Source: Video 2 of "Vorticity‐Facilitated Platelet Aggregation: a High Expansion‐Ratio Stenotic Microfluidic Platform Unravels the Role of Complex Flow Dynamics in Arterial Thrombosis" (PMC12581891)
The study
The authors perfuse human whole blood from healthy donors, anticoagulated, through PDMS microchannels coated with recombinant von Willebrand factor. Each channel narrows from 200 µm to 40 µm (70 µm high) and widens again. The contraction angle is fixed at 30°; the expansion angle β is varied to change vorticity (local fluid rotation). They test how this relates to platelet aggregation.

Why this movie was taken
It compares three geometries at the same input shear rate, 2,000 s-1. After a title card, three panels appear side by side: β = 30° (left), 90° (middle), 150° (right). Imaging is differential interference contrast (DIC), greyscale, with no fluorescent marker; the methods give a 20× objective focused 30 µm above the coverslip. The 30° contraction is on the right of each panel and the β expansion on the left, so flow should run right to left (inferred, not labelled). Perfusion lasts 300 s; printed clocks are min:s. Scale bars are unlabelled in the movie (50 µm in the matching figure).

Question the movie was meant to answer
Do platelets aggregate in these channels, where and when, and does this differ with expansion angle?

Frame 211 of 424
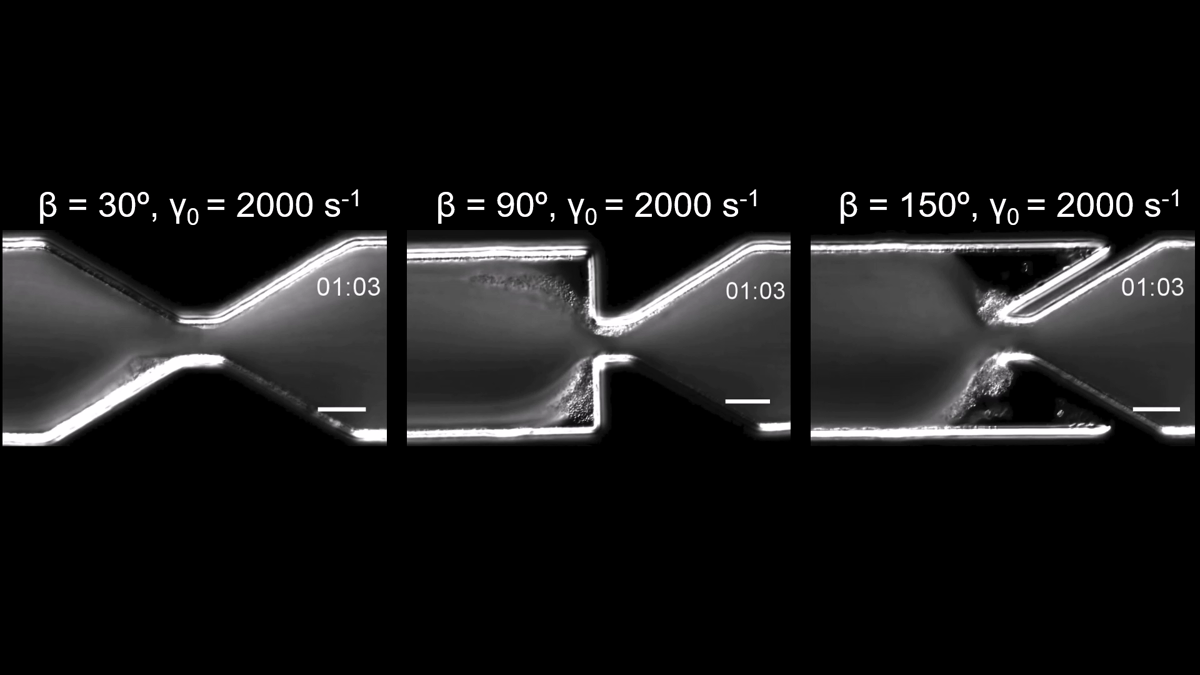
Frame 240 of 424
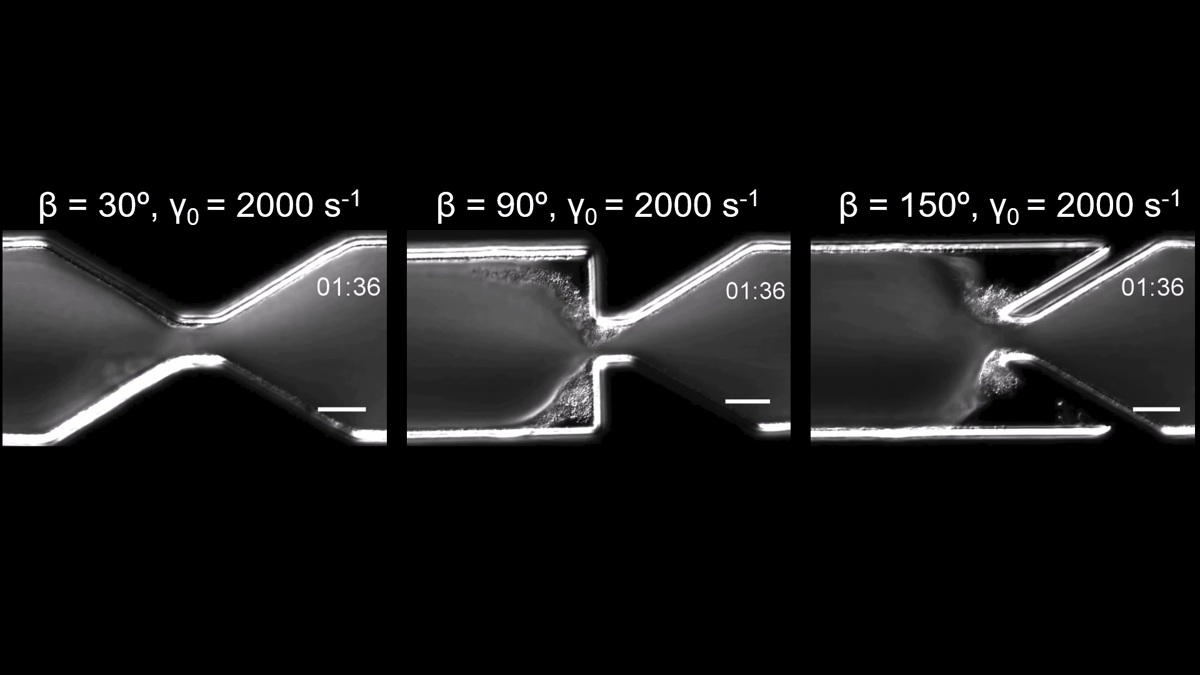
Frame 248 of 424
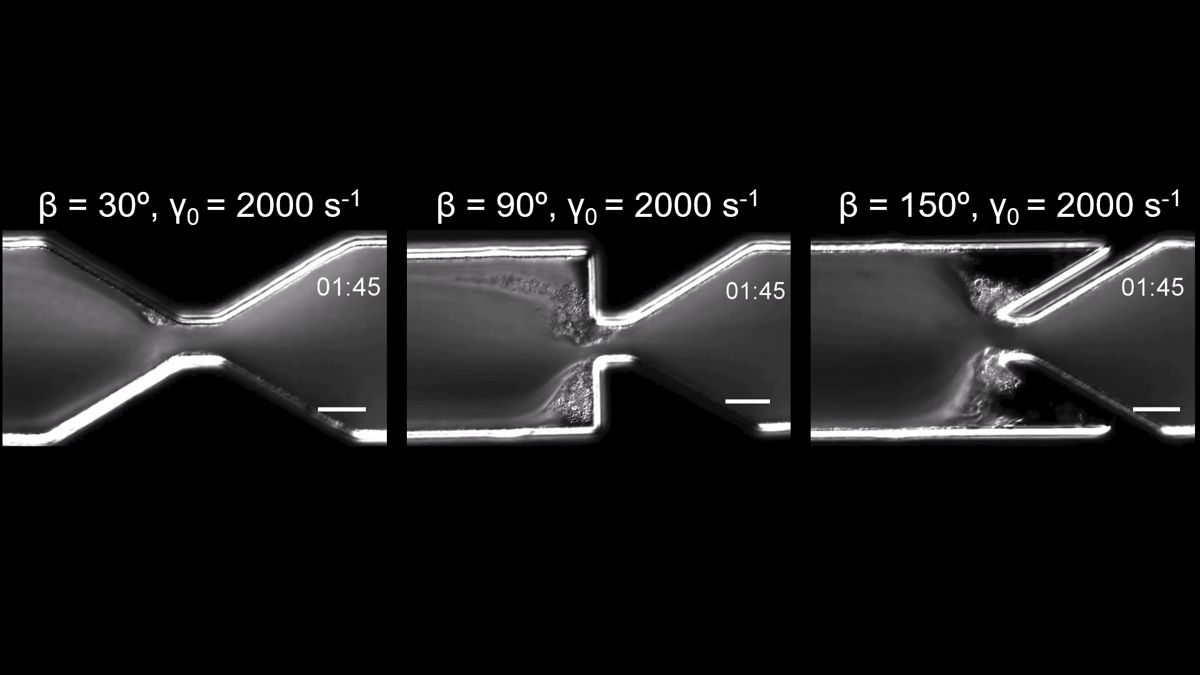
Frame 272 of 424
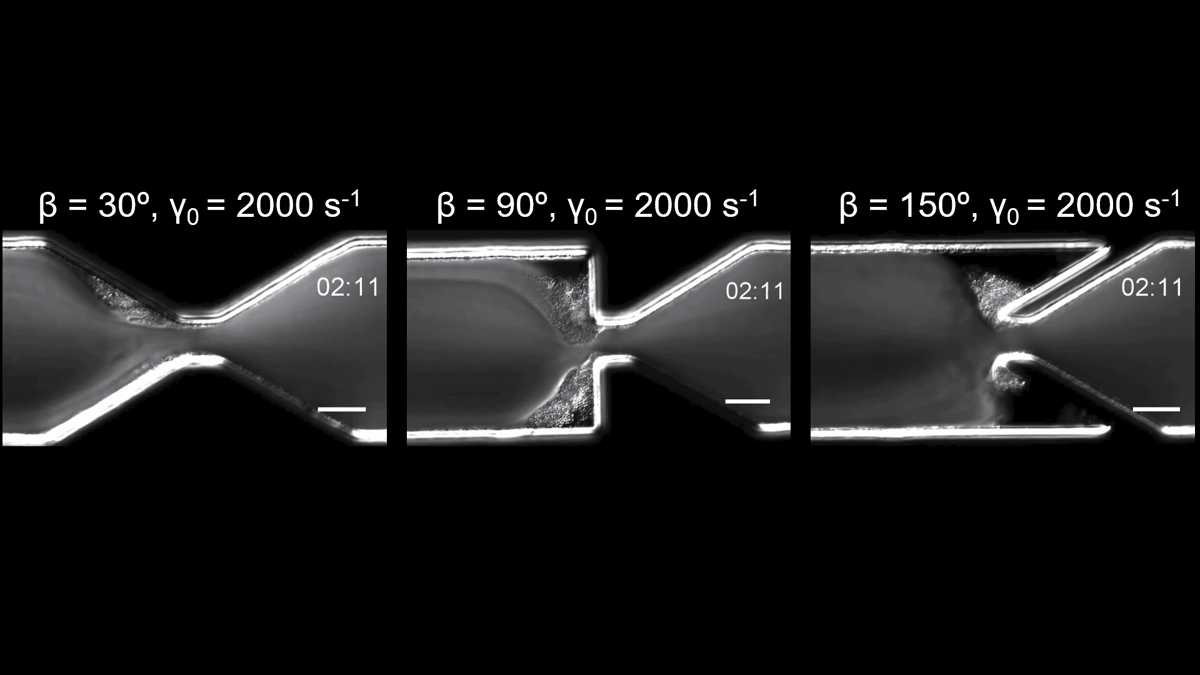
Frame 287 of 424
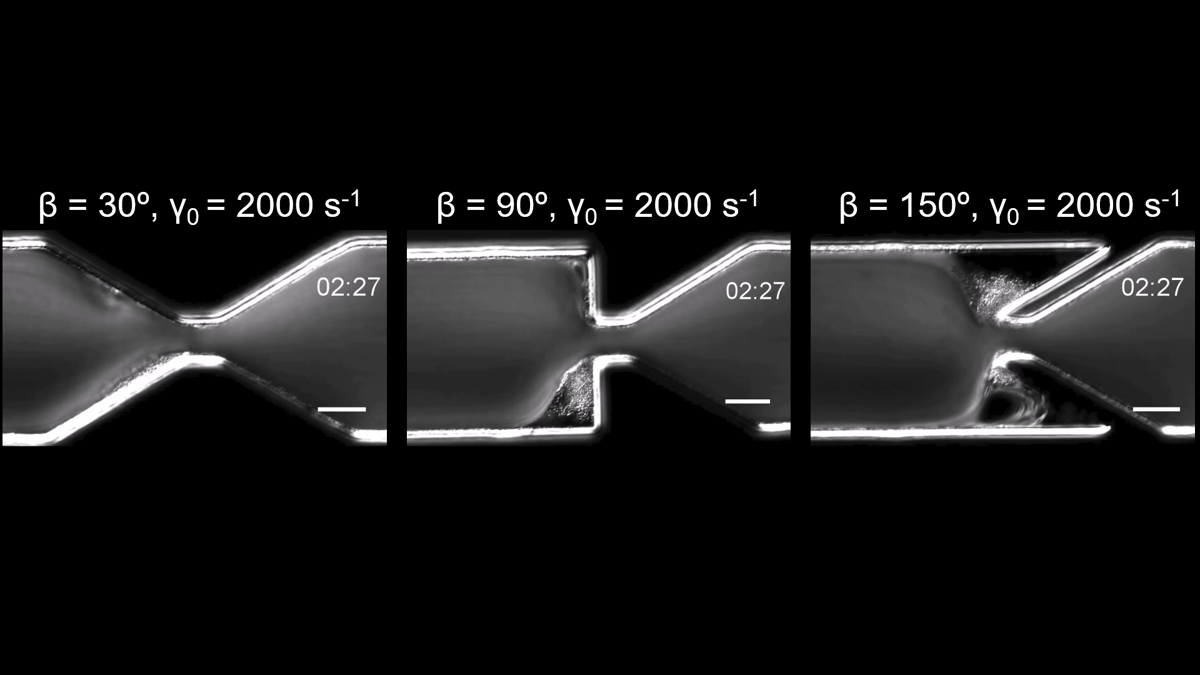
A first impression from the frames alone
Aggregates fill the sheltered corners and turn an abrupt outlet into a gentler one, perhaps cancelling the vorticity that favoured them. Seen: by 3:24–3:38 both 90° corners hold wedges whose smooth stream-facing edges slope from the throat toward the outer wall. The larger 150° aggregate also has a smooth curved front and changes little in overall size from about 2:31 to the end, although perfusion continues. Inference: growth may continue until the deposit reaches the jet boundary, beyond which additions are trimmed. The effective expansion angle then falls with time, so the nominal β describes only the early flow. A plateau could instead reflect platelet desensitisation or a balance of random gain and loss.

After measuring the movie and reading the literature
Platelet clots fill corners, then repeatedly lose pieces
Platelet clots behind a sudden channel widening do form sloping wedges, but in this movie their size is interrupted by sudden losses and regrowth rather than holding still, and a simple flow model does not show that the wedges cancel the rotating flow.

Blood leaving the throat meets a 90° step or a re-entrant 150° pocket. The reader saw clots fill the shelter, make the outlet gentler, hold their size, and perhaps cancel the vorticity that favoured them. The decisive tests, stress at the clot edge, replicate 90° runs and a moulded wedge, cannot be done from these files, so cause remains inferred.

The wedge shape is real in both 90° corners of this one run. The red-cell front falls from 78-89° to about 60-69°, a moderate change.

The steady size is not. I counted nine lasting drops of at least 30%, in all four corners; six are clear losses by eye, three show a blurred or separating front with an intact core. The upper 90° clot left almost entirely at 147 s, from 3,328 to 201 µm2, and regrew to about 1,700. Only the upper 150° clot roughly kept its size.

Other movies limit what this means. In S3 at 2,000 s-1 the upper clot shrank by over 40%, but gradually in the stills, more like compaction or erosion than tearing. At 5,000 s-1 clots kept growing and reached farther downstream. The paper's confocal 150° averages also rise to 300 s, against its own DIC levelling in Figure 3F. So neither a plateau nor loss-limited growth is general. For this movie alone I put loss to the stream as the main limit at 0.6.

I used measured outlines as walls in a simple 2D flow model. The clean 90° step has almost no reverse flow (about 60 µm2). An early lip deposit raises it to 375-596. Late wedges give 79 to 1,124 depending on a few micrometres, with very slow rotation. The tightest outlines favour the reader; the loosened ones do not. Peak vorticity in the expansion rises about 1.5- to 2-fold at 90°, and at 150° between hardly at all and about 2.4-fold. 'Cancels the vorticity' is not supported, though weaker rotation inside the shelter is possible.

The paper already reports that 90° aggregates reshape the outlet and that 90° growth plateaus, but says they create a vortex. Tovar-Lopez 2013 reported lip aggregates that induce a corner vortex and limit themselves by size and shape; Matsuhashi 2017 a clot of constant length behind an abrupt outlet.

What is left is a caution: nominal β describes the empty channel, and one endpoint area can fall just before or after a loss. Replicate 90° movies with breakage times scored would test it.

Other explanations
1. Wedge cancels vorticity and growth stops (reader). 0.1 as main cause. For: with tight outlines reverse-flow area falls to 79-89 µm2 at 90°, from 596 at 30-37 s, and at 150° to 64 at 280-296 s; rotation in the remaining 90° pocket is slow, 1-12 s-1 against 82 early. Against: not robust, loosened late outlines give 370-1,124 µm2 at 90° and 7,156-9,260 at 150° (clean 6,146); the clean 90° step has only 59-64; peak vorticity does not fall in any late robustness case (8 of 8). The reader's flow-with-outline test was run; the moulded-wedge test cannot be.
2. Aggregates create recirculation (source paper; Tovar-Lopez 2013). 0.6 for the early 90° phase, compatible with the best explanation. For: modelled reverse flow 59-64 to 375-596 µm2 with the 30-37 s lip deposit; red-cell-poor lower corner at frame 185 with granules only near the lip. Against: 52-60 s model gives 365 with a large clot, and no velocity was measured.
3. Compaction or slow surface erosion. 0.2 in this movie; fits the S3 upper decline best.
4. Platelet desensitisation. 0.05. Against: regrowth after 147 s; 5,000 s-1 keeps growing.
5. Unbiased random gain and loss: not separable in single runs.
6. Defocus or motion blur mistaken for loss: explains at most 3 of 9 drops.

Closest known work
Nearest, opened (passages): PMC3806794, Tovar-Lopez 2013. Same: whole-blood platelet aggregate grows from the lip of a micro-expansion, induces a corner vortex at Reynolds 0.78, and is 'self-limiting' at a critical size and shape. Differs: brake assigned to lift forces on cells, one-sided stenosis, no wedge angle, no loss-and-regrowth count in the passages read.
Opened (passages): PMC5686247, Matsuhashi 2017. Same: clot behind an untapered outlet has constant length (0.55 mm at 10 min, 0.51 mm at 60 min), tied to flow reattachment. Differs: millimetre scale, pulsatile.
Not opened, abstracts only: PMC4682839, PMC10901920, PMC10358939, PMC7596481 (thrombus growth and shrinkage).
Left as new: only the wedge angle (60-69°) and the count of losses in this one movie.

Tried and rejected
Texture-only segmentation counted the red-cell rim. Front angles jump in sign for the upper corner during the streamer and at 150°, and are not used there. Streamfunction eddy area counted a one-pixel wall band (848 µm2 even at 30°); reverse velocity (0 at 30°) used instead. 90° model at 110-125 s did not converge (0.31 of target flow), discarded. Full-resolution model too slow. My earlier wording that shedding bounds growth in general is withdrawn: S3 and the confocal figures go against it. Model limits: 2D with depth drag, Newtonian, impermeable clot, fixed flow, 2.2 µm grid, assumed viscosity. Positive control: no reverse flow at 30°, almost none at 90°, large pocket at 150°, as in the paper's Figure 2A.

